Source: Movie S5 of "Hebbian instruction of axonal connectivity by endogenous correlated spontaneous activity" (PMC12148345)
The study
The authors image the superior colliculus (SC) of awake, head-fixed neonatal mice through a cranial window, in the dark. They record spontaneous activity before eye opening together with the branches of individual retinal ganglion cell (RGC) axons, and ask how the two are related.

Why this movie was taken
It records one RGC axon and the SC neurons around it at the same time, in an untreated Ai162 mouse at postnatal day 8, by two-photon dual-color calcium imaging. Left panel (green): GCaMP6s in the presynaptic axon, labeled sparsely by eye injection of virus; color scale ΔF/F 0 to 1.4. Right panel (magenta): jRGECO1a in most SC neurons (postsynaptic), from virus injected into the SC; ΔF/F 0 to 2.5. Both are calcium indicators, brighter when calcium rises. Both panels show the same field. The orange circle marks the region of interest at the center of the axon arbor. R, C, L, M: rostral, caudal, lateral, medial. Recorded at 5.08 Hz, played at 5x; no clock or scale bar is visible in the frames supplied.

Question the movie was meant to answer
When and where does calcium change in the single axon and in the surrounding SC neurons, and how do the two signals relate in time and space?

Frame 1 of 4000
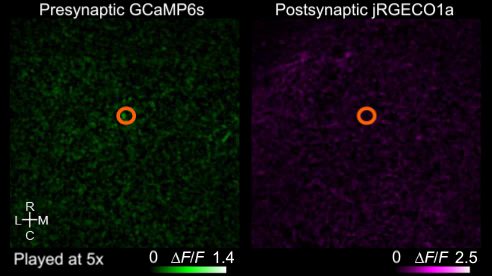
In a P8 mouse, before eye opening, retinal ganglion cells (RGCs) already drive the superior colliculus (SC) without vision. From other work, starburst amacrine cells at about this age release acetylcholine to set off retinal waves, in which neighbouring RGCs fire bursts together. RGC axons terminate in topographic order, so a retinal wave becomes a band of activity sweeping across the SC, where glutamate released by many converging axons depolarises the local neurons. Spikes open voltage-gated calcium channels in the axon and its boutons, which GCaMP6s reports; in SC neurons, jRGECO1a reports calcium entering through spiking and probably NMDA receptors. Recording both shows whether this one axon fires when the neurons around its arbor fire, the correlation that Hebbian models use to decide which branches are kept.

At this moment the circuit is between waves. The axon is near its resting calcium: GCaMP6s shows only noise-level fluctuation and no branches stand out, as expected when ΔF/F displays change rather than anatomy. SC neurons around the arbor centre are equally quiet. A faint jRGECO1a elevation among rostrolateral cells and neuropil could be the tail of an earlier event, weak local activity or slight tissue motion; one frame cannot say which.

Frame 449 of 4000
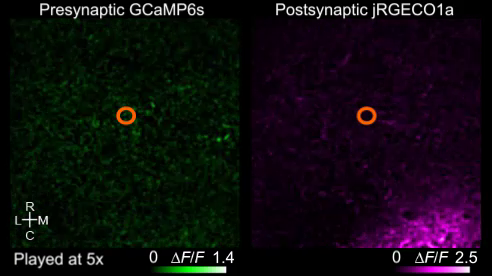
A wave-like burst is now recruiting SC neurons in the caudomedial corner of the field, while the circuit around the labelled arbor stays quiet. There, jRGECO1a rises in a dense, continuous patch of cells and neuropil with a graded front, as expected if many neighbouring RGC axons are releasing glutamate together. By SC topography known from other work, this input would come from RGCs more ventral and nasal in the retina than the recorded cell. The patch appeared in the extreme corner about 5-6 s ago (if each movie frame is one recorded frame) and has since widened laterally and slightly rostrally, so the wave is entering the field from the caudomedial side.

The axon shows no clear arbor-wide GCaMP6s rise. A few puncta near the arbor centre and medial edge are weak, and the medial ones flickered before the burst, so its RGC has probably not been recruited.

Earlier, jRGECO1a rose in scattered patches across most of the field, then faded without a matching axonal response. These patches, interspersed with dark gaps, look more like tissue displacement as the awake pup moved than a wave, though diffuse SC activity remains possible.

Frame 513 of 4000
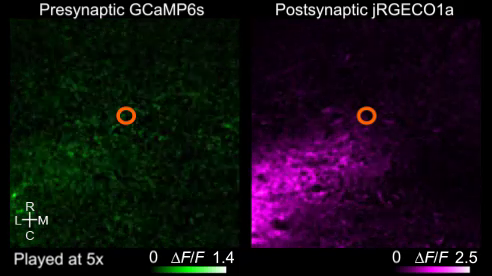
A single retinal wave is probably sweeping through the SC map and turning toward the labelled arbor. jRGECO1a activity spreads from the caudomedial corner laterally along the caudal SC, then its front advances rostrally on the lateral side, now just caudolateral to the arbor centre. By known topography, firing would be moving from ventral toward dorsal retina, then from nasal toward temporal. The move takes roughly 13 s if each movie frame is one recorded frame, far slower than axonal conduction and consistent with relay through the starburst network.

Medial SC neurons have returned near baseline behind the front, so excitation travels as a band. Their input has probably ended, with calcium then being cleared; refractory starburst cells probably help steer the wave onward.

The axon still shows no arbor-wide GCaMP6s rise. The faint, diffuse GCaMP6s haze follows the jRGECO1a band, so it may be spectral bleed-through; a brighter punctum at the lateral edge could be a bouton, but its owner is uncertain.

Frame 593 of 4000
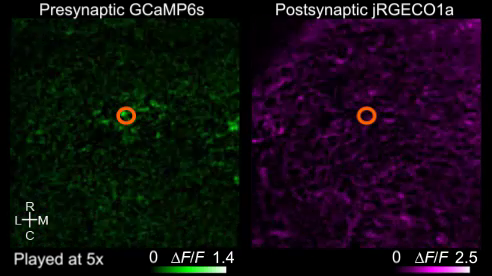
The retinal wave has crossed the labelled arbor and recruited its RGC. SC neurons at the arbor's caudal edge rose first, while the axon was still quiet, probably driven by other axons whose arbors overlap it. As the jRGECO1a band centred on the arbor, GCaMP6s rose nearly together in central puncta, short branches and a thin caudolateral branch, within about a second of the local SC rise, as expected if a spike burst invaded the whole terminal and opened calcium channels in its boutons. Around the caudolateral branch, SC neurons were already strongly active when it lit. This is the pre- and postsynaptic coincidence a Hebbian rule could use.

The band then moved rostrally and medially, leaving local neurons near baseline while the axon stayed bright, its centre falling to half about 5 s after the SC did. Slow GCaMP6s decay probably explains much of this lag, because jRGECO1a is a faster indicator in other work [PMC4846379], though longer axonal firing is possible.

Puncta at the medial edge lit later, when the band reached them, so they probably belong to another axon. The diffuse GCaMP6s haze followed the band rostrally and medially, and faded with it, so bleed-through remains possible.

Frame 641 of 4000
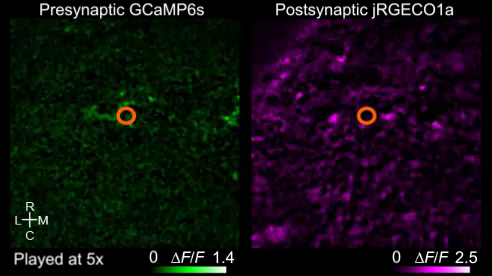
The wave has left this part of the SC, and the circuit is settling back into the quiet between waves. The remaining jRGECO1a glow in the rostromedial corner fades over the first few seconds, and no new band follows. Starburst refractoriness, known from other work, probably keeps this patch of retina from restarting at once.

Isolated SC cells stand out instead, including one just lateral to the arbor centre and a group in the caudolateral corner. They are weakly raised for several seconds, then brighten abruptly with many others across the field. Sparse local firing could do this, but the simultaneous bright and dark outlines, without a front, fit tissue displacement better.

The arbor-wide GCaMP6s signal reaches noise level about 2 s into this interval, roughly 11-12 s after its peak (if each movie frame is one recorded frame), as calcium clearance and slow indicator decay would predict. Only central puncta then flicker weakly. A short lateral branch shows at the end together with the abrupt SC speckle, so a focus shift is likelier than a second burst.

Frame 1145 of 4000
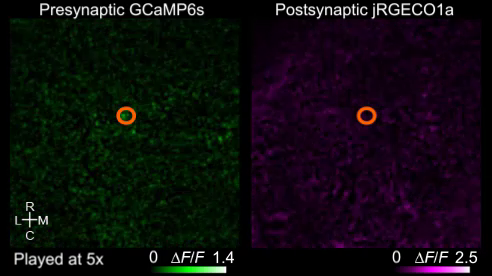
The circuit spends this interval, about 100 s if each movie frame is one recorded frame, in the gap between retinal waves. jRGECO1a falls to near baseline around the arbor, and the axon shows no arbor-wide GCaMP6s rise, only flickering puncta near its centre and at the medial edge. No coherent band crosses the field. From other work, the slow afterhyperpolarisation of starburst cells lasts tens of seconds [PMC4256014], so it can explain part of such a pause, and rarity of new wave starts probably explains the rest.

Caudal to the arbor, a small patch of SC neurons flickers weakly on and off from about midway, for several seconds at a time. It could be a small wave that failed to spread, but its streaky bright and dark texture also fits local tissue movement.

Later, the field-wide speckle returns at least twice, including the same cell just lateral to the arbor centre, then fades. It repeats much of the bright and dark pattern seen after the first wave, without a front or axonal burst. That strengthens the displacement reading, although repeated firing of those cells remains possible.

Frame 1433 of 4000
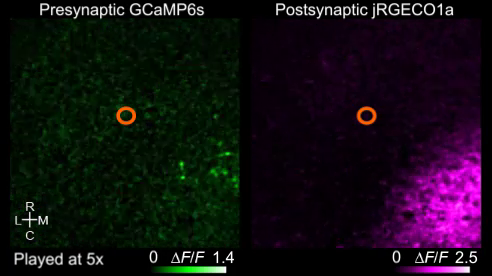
A second retinal wave has reached the caudomedial SC after nearly a minute of further quiet (if each movie frame is one recorded frame). Within about 5 s, SC neurons there go from baseline to strong jRGECO1a signal across cells and neuropil, graded at the rostrolateral border, as expected from many RGC axons releasing glutamate together. Cell-sized dark spots are probably indicator-free nuclei or unrecruited cells. As in the first wave, activity starts at the caudomedial edge and spreads inward, here advancing laterally and rostrally, so by known topography firing is moving into this part of the map from ventronasal retina.

Presynaptic puncta and a short branch at the medial edge, plus a closer pair, light up in or beside the active territory, while the axon at the arbor centre stays dark. Because a spike burst normally invades a whole terminal, these probably belong to another RGC, supporting the earlier reading, though distal branches of this axon are not excluded. A faint, diffuse GCaMP6s haze rises with the strong jRGECO1a patch and covers the same territory, so spectral bleed-through remains possible, as do out-of-focus axons.

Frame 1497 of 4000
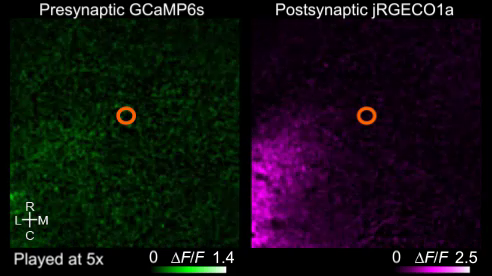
The second retinal wave sweeps laterally across the caudal SC and passes just caudal to the labelled arbor's centre, so far without recruiting its RGC. Over about 13 s, if each movie frame is one recorded frame, the jRGECO1a band moves from the caudomedial corner to the lateral edge, while SC neurons behind it return toward baseline. By topography, firing probably travels from ventral to dorsal within nasal retina.

jRGECO1a rises only weakly near the arbor centre, and the axon there shows no clear GCaMP6s rise. Its RGC probably lies just outside the strip of retina crossed so far. The first wave also reached the caudolateral SC before turning toward the arbor, so a later recruitment is still open.

The medial presynaptic puncta fade within several seconds as the band leaves, strengthening their assignment to another axon. A patch at the caudolateral edge lights as the band arrives, perhaps a third. The diffuse GCaMP6s haze moves laterally with the band and dims behind it, as spectral bleed-through would; out-of-focus axons remain possible.

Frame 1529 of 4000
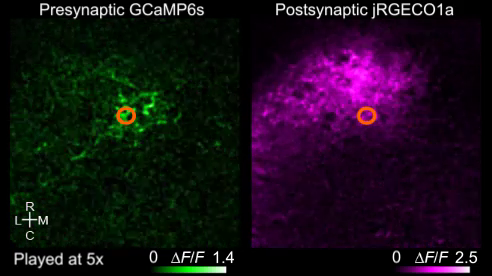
The second retinal wave turns back toward the arbor and recruits its RGC. The jRGECO1a band leaves the caudolateral SC and sweeps rostrally and medially in about 6 s, probably tracking firing toward temporal and then ventral retina. Neurons rostrolateral to the arbor centre brighten while the axon is still quiet. About a second later, as the strongest activity arrives just rostral to the centre, GCaMP6s appears in medial puncta and then fills branches around the centre, probably as a spike burst invades the terminal. At the centre itself, axonal and SC calcium reach half of their peaks within about a second of each other.

The shared burst meets different postsynaptic activity: rostral branches lie in strongly active SC, whereas a caudolateral branch lights where jRGECO1a is only about half as strong as on the medial side and already past its peak. A Hebbian rule could therefore favour the rostral branches, although in the first wave the same caudolateral territory was strongly active.

Caudolateral puncta lit before the arbor, so they may belong to another axon. As in the first wave, the band turns laterally and then rostromedially, though two events do not establish a preferred route.

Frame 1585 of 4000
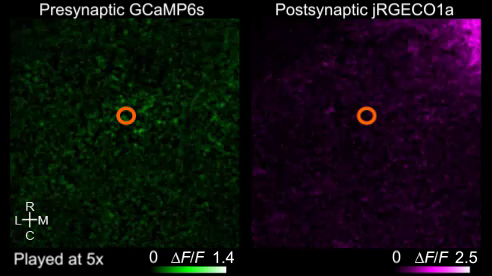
The RGC's burst peaks and ends while the second wave continues without it. Over the first few seconds, GCaMP6s brightens in puncta around the arbor centre and along the caudolateral branch, even as jRGECO1a falls at the centre and the strongest SC activity moves rostrally. The band then exits through the rostromedial corner, probably as firing travels toward ventrotemporal retina.

The caudolateral branch brightens and dims with the central arbor, so it probably belongs to the same axon, yet the SC neurons around it are already fading from a modest peak. This strengthens the idea that sister branches share a burst but meet different postsynaptic partners. A branch just rostral to the centre also peaks with the arbor. Thin processes farther rostrolateral, by contrast, lose more than half their signal within a second or two while the rest stays near its peak, so they probably belong to another axon.

Medial puncta persist longest, but the arbor is near noise within about 11 s, if each movie frame is one recorded frame. Calcium clearance and slow GCaMP6s decay could explain that tail. Late streaky jRGECO1a texture without a front is probably displacement.

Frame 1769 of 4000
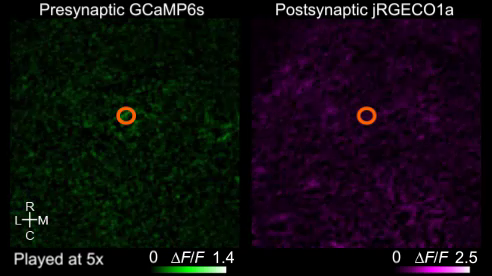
The circuit returns to the quiet between waves, and the recorded RGC does not fire a third arbor-wide burst over about 36 s, if each movie frame is one recorded frame. The wave's jRGECO1a band fades from the rostromedial corner over the first few seconds. About 6 s in, bright and dark streaks cover the whole field briefly, fitting displacement as the awake pup moved.

A presynaptic punctum at the medial edge, rostral to the medial branch seen earlier, brightens as the wave leaves, peaks about 5 s in, before the streaks appear, and fades over the next 13 s or so. Because it starts without any sign of movement, late firing in another axon is likelier than a focus shift, although SC neurons around it were already near baseline and the central arbor stayed near noise.

After a long flat stretch, abrupt field-wide speckle appears about 31 s in, as strong as any in the quiet so far, and leaves jRGECO1a patchily raised across much of the SC, brightest for a moment rostrolaterally. There is no front, and only faint presynaptic segments show. Movement, or diffuse SC activity of non-retinal origin, could do this; it does not look like a third wave.

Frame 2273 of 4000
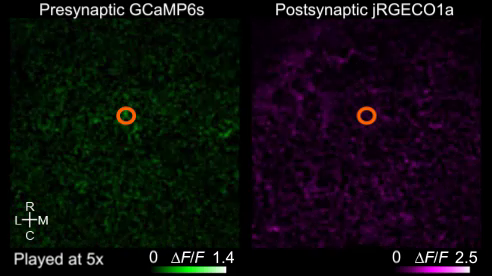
The circuit stays between retinal waves for about 99 s more, if each movie frame is one recorded frame, and the recorded RGC shows no arbor-wide burst. Both earlier waves took over 30 s to cross this field, so a full one would have shown.

The patchy SC rise seen last time persists for about 20 s and strengthens twice into field-wide bright and dark speckle, including the same cell just lateral to the arbor centre, before it fades. Small, mostly streaky patches then appear along the caudal SC, first caudomedially, where both waves entered, and later caudolaterally for about 5 s, but none spreads. After a long flat stretch, patchy jRGECO1a returns without a front.

The medial presynaptic branch is clearest while the SC is diffusely raised or speckled and fades between those episodes, whereas the arbor as a whole does not brighten with them. Because the speckle repeats much of the same cell pattern each time, a focus shift from pup movement is the likelier cause of these medial flickers, although movement-linked activity in both cell types cannot be excluded. Faint central puncta now reappear similarly, so they are weak evidence of spiking.

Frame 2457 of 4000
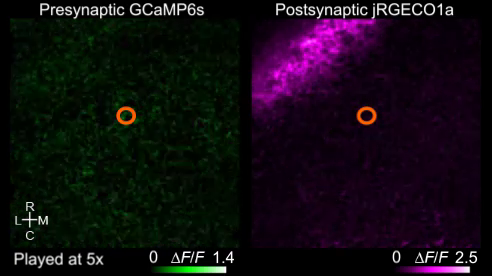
A third retinal wave has reached this part of the SC, but it enters rostrolaterally rather than caudomedially as the first two did. The far rostrolateral corner rises weakly first; within about 5 s (if each movie frame is one recorded frame), SC neurons and neuropil just caudomedial to it reach strong jRGECO1a signal in an oblique band, while the corner itself dims. The wave is therefore moving inward, toward the arbor. By known topography, its input probably comes from dorsotemporal retina, so this wave began elsewhere or took another route.

The arbor centre stays quiet in both channels, so the RGC has probably not been recruited yet. Only a faint GCaMP6s haze lies under the band, too weak at this moment to say whether it is bleed-through.

Beforehand, central and medial presynaptic puncta flickered, sometimes when SC speckle was weak, so the focus-shift explanation is not complete; sporadic spikes remain possible. Both signals subside by the time the wave appears.

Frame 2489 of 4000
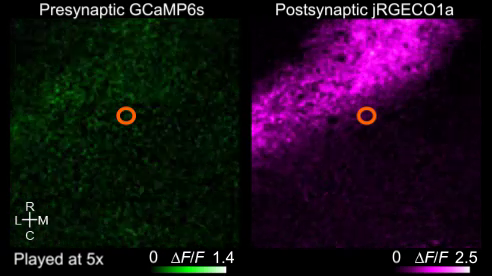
The third wave is advancing toward the arbor, its firing probably spreading from dorsotemporal retina toward nasal and ventral retina. Over about 6 s (if each movie frame is one recorded frame), the jRGECO1a front moves caudomedially and now touches the rostrolateral side of the arbor centre. SC neurons in the rostrolateral corner meanwhile return to baseline, so excitation again travels as a band. Activity is now strongest just rostral to the arbor, while the lateral part becomes patchier, so the wave seems to be shifting medially.

The arbor centre shows no clear GCaMP6s rise, although neighbouring SC neurons are already strongly active; overlapping axons from other RGCs probably drive them. Puncta rostrolateral to the centre brighten and stay in place as the band passes, so they are probably real boutons. They lie near the far rostrolateral processes assigned to another axon in the second wave, and lighting before the central arbor again favours another owner.

A diffuse GCaMP6s haze now follows the band and covers the same territory, so spectral bleed-through probably contributes; out-of-focus axons could also add to it.

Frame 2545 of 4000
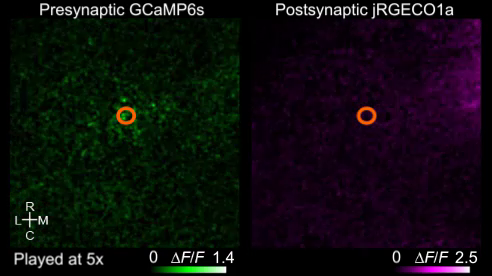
The third wave recruits the recorded RGC as its caudal edge reaches the arbor, then carries on medially without it. Within about 2 s (if each movie frame is one recorded frame), jRGECO1a rises at the arbor centre and GCaMP6s appears in puncta and short branches there. By about 4 s, GCaMP6s has filled the arbor, including the caudolateral branch, again suggesting a burst invading the whole terminal. The band leaves through the medial edge, so firing probably moves mainly toward ventral retina; most caudal SC stays quiet, so the spread toward nasal retina stalls near this RGC's map position.

Because the wave's edge cuts through the arbor, rostromedial branches share the burst with strongly active neurons, while the caudolateral branch meets activity about half as strong and earlier to fade. The second wave gave a similar imbalance from another direction, but the first did not, so any Hebbian bias would depend on each wave's path.

SC neurons at the centre are near baseline by 7 s, but GCaMP6s fades toward noise by 11 s, probably through slow indicator decay. The earlier rostrolateral puncta stay dim during the burst, supporting another owner.

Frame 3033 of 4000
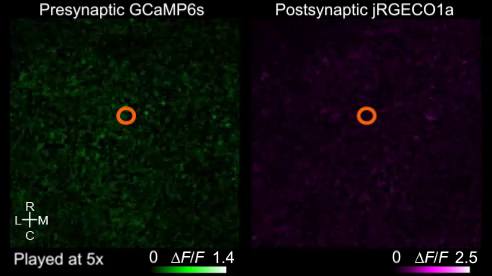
The circuit stays between retinal waves for about 96 s after the third wave (if each movie frame is one recorded frame), and the recorded RGC shows no arbor-wide GCaMP6s rise. The first three waves reached this field roughly 200 s apart, so this silence fits a slow cycle. Starburst afterhyperpolarisation lasts tens of seconds in other work [PMC4256014], so it probably sets only part of that cycle.

The wave's last jRGECO1a glow creeps caudally along the medial edge and fades over about 10 s, so firing at the edge of this map region outlasts the main band. Streaky speckle then spreads weakly across the field without a front and fades, again fitting pup movement. Small caudal patches that follow do not grow into a band.

The medial presynaptic branch shows clearly during the speckle, as focus shift predicts, but medial puncta also appear when speckle is weak, so sporadic spikes in that axon remain possible. For the last 7 s or so, an isolated SC spot medial to the arbor is weakly bright, without evidence of a new wave.

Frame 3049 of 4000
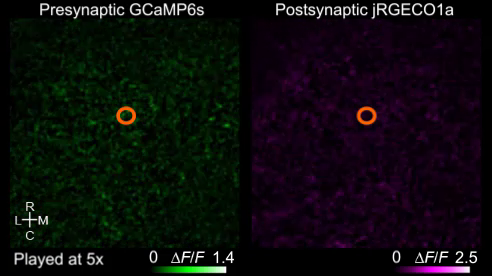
The circuit stays in the quiet between waves, and the recorded RGC fires no arbor-wide burst over about 3 s (if each movie frame is one recorded frame). Short presynaptic segments just rostral and medial to the arbor centre brighten briefly while SC neurons are at their quietest, and they have largely faded within about 2 s. The caudolateral branch, which joined the earlier bursts, does not light with them. That argues against a strong burst invading the whole terminal; a stray spike, a small focus shift or noise is likelier.

As those segments fade, jRGECO1a rises weakly and patchily in rostrolateral and caudal SC at once and holds for about a second without a front. Retinal input would normally recruit neighbouring neurons in order, so pup movement or diffuse non-retinal activity fits better. Medial puncta show again during this rise, as they did in earlier speckled episodes. The isolated SC spot medial to the arbor dims toward noise without recruiting its neighbours, so it has not seeded a wave.

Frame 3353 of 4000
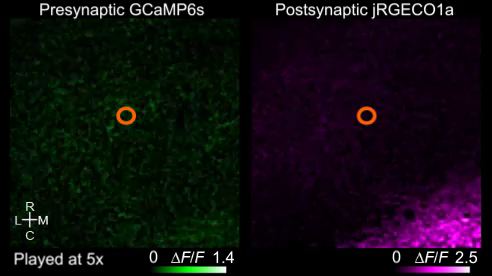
A fourth retinal wave has reached the caudomedial SC, after about 56 s more of quiet (if each movie frame is one recorded frame). Within about 4 s, SC neurons and neuropil there go from baseline to strong jRGECO1a signal, graded toward the arbor, so ventronasal RGCs are probably driving them by known topography. Two earlier waves appeared in this corner, which suggests a favoured entry side but not a fixed one, given the third. The gap of about 178 s since the third wave appeared again fits a slow cycle.

The arbor centre stays near baseline in both channels, so the RGC has probably not been recruited. The medial puncta that lit beside the second wave are dim, so that neighbouring axon may not be recruited yet either. A faint caudomedial GCaMP6s haze matches the active patch, leaving bleed-through or out-of-focus axons possible.

About 10 s into the quiet, field-wide speckle came and went without a front, again fitting movement. Medial puncta appeared then, but also during later SC quiet, which keeps sporadic spikes possible.

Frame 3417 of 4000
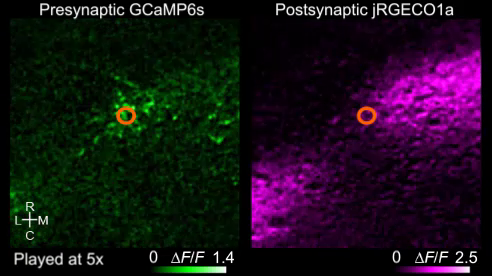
The fourth retinal wave splits in two, and its medial branch recruits the recorded RGC. Over about 6 s (if each movie frame is one recorded frame), jRGECO1a spreads as an oblique band along the caudal SC. The band's middle then fades just short of the arbor, while one lobe continues caudolaterally and the other runs rostrally on the medial side. The starburst network probably failed to relay the wave at that point, perhaps because cells there were still refractory. Firing would then be moving separately toward dorsonasal and ventrotemporal retina.

Medial presynaptic segments light in caudal-to-rostral order with the band, so they may belong to more than one axon, not the single neighbour I assumed.

Within the last 2 s, as the medial lobe's edge touches the arbor centre, GCaMP6s fills the arbor, including the caudolateral branch, which lies in the weakly active gap between lobes. Rostromedial branches again share the burst with strongly active neurons. SC texture is streaky now, suggesting movement, but the familiar arbor-wide pattern favours a true burst.

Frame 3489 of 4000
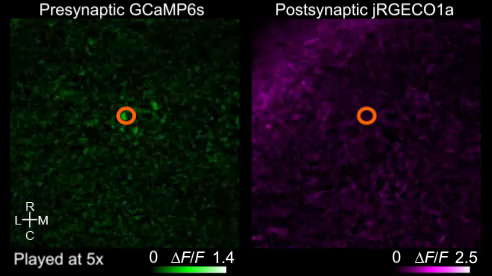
The fourth wave recruits the gap it had left, and the RGC's burst peaks as SC neurons around its arbor become active. In the first 5 s (if each movie frame is one recorded frame), jRGECO1a spreads through the arbor centre and its caudolateral side, joining the two lobes into one oblique band. The lobes were therefore not separate waves for long; starburst relay in the gap was probably delayed rather than blocked.

GCaMP6s is strongest over those seconds, in central, rostral, rostromedial and caudolateral branches. The caudolateral branch now meets moderately active neurons, so its mismatch in this wave was partly one of timing: it lit 3-4 s before its neighbours peaked.

Medial puncta fade as the band leaves them, while lateral puncta brighten near its later path, again suggesting other axons. The joined band sweeps rostrally as a whole. Its strongest part leaves through the rostromedial SC, as in the first two waves, and a weaker remainder lingers rostrolaterally for a few seconds more, probably tracking ventrotemporal and then dorsotemporal retina. GCaMP6s is near noise by about 12 s, with only faint central puncta, consistent with calcium clearance and slow indicator decay.

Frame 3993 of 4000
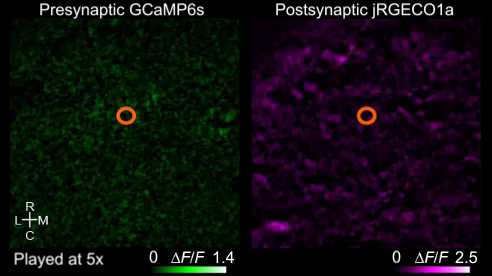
The fourth wave has ended, and the circuit spends most of the remaining 99 s or so (if each movie frame is one recorded frame) in the quiet between waves. SC neurons lose the rostrolateral jRGECO1a signal within several seconds, and the recorded RGC shows no further arbor-wide GCaMP6s rise. Another large wave is not yet overdue: the first four appeared about 178-200 s apart, and only about 130 s have passed since the fourth.

A small, smooth patch of SC neurons rises caudolaterally about 62 s in, lasts about 11 s, waxing twice, and stays confined to roughly a fifth of the field's width. Its smooth texture and duration fit a weak local wave, or the edge of one outside the field, better than movement. It never reaches the arbor, and the axon stays silent.

About 20-30 s in, and again at the end, SC cells brighten across the field with sharp dark gaps and no front, again fitting pup movement. At the end medial presynaptic puncta and a short segment rostromedial to the arbor centre reappear with it, while the caudolateral branch stays dim, so a focus shift is likelier than a burst. Across the recording, all clear arbor-wide bursts came as waves reached the arbor.

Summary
Before eye opening, retinal waves drive the SC. From other work, starburst cells make neighbouring RGCs burst together, and topographic axons turn this into a travelling band of SC activity. If each movie frame is one recorded frame, four large waves entered the field at about 83, 278, 478 and 656 s, roughly 178-200 s apart. Waves one, two and four appeared caudomedially, the third rostrolaterally. The first two turned laterally and left rostromedially, the third left medially, and the fourth swept out rostrally, strongest rostromedially and last rostrolaterally.

Each wave recruited the recorded RGC when it reached the arbor, at about 104, 300, 492 and 672 s. In all four, GCaMP6s filled central branches and a caudolateral branch, probably as a spike burst invaded the terminal. It faded over about 10 s, and at the centre fell to half some 2-5 s after the SC did, probably in part through slow indicator decay. Between waves both cell types stayed near baseline apart from flickering puncta, field-wide SC speckle that fits pup movement, and one weak caudolateral SC event of about 11 s near the end that did not reach the arbor. No fifth large wave was evident by 786 s.

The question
The movie answers this largely. At the arbor centre, axonal and SC calcium reached half of their peaks within about a second of each other in every wave, and clear arbor-wide bursts came only with waves reaching the arbor (frames 533-593, 1520-1585, 2500-2545, 3417-3466). Quiet frames such as 1145, 1769, 3033 and 3993 show none. Spatially, the arbor lights broadly together while SC activity sweeps past, so branches share a burst but meet different postsynaptic activity. Nearby SC neurons often rose first, probably driven by overlapping axons, but in wave four the axon lit before its caudolateral neighbours. A diffuse GCaMP6s haze rose and fell in step with jRGECO1a, so spectral bleed-through probably contributes to it; the branched arbor signal outlasted the SC signal and is not explained that way. Exact spike order, causation and effects on branches remain unresolved: the indicators differ in kinetics, samples checked were over a second apart, and this is one axon.

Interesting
1. The caudolateral branch fired with the arbor in every wave, but its SC neighbours differed: strongly active in wave one, about half as active as those on the medial side in waves two and three, and late by 3-4 s in wave four. Wave direction may therefore set how well each branch is matched. I am fairly sure of the differences; any effect on pruning is a guess. Follow each branch structurally for hours, with and without NMDA receptor block.

2. The fourth wave left a gap near the arbor, then filled it within seconds. Local starburst refractoriness could delay relay and change pre/post timing. The delayed filling is fairly secure, its cause speculative. Image retinal waves directly and test whether the gap follows recent starburst activity.

3. SC cells repeatedly brightened across the field without a front, in a bright and dark pattern much the same each time, often with medial presynaptic puncta but not the whole arbor. Displacement is likeliest, but movement-linked SC activity of non-retinal origin is possible. Record pup movement alongside a calcium-insensitive fluorophore, then silence the retina.

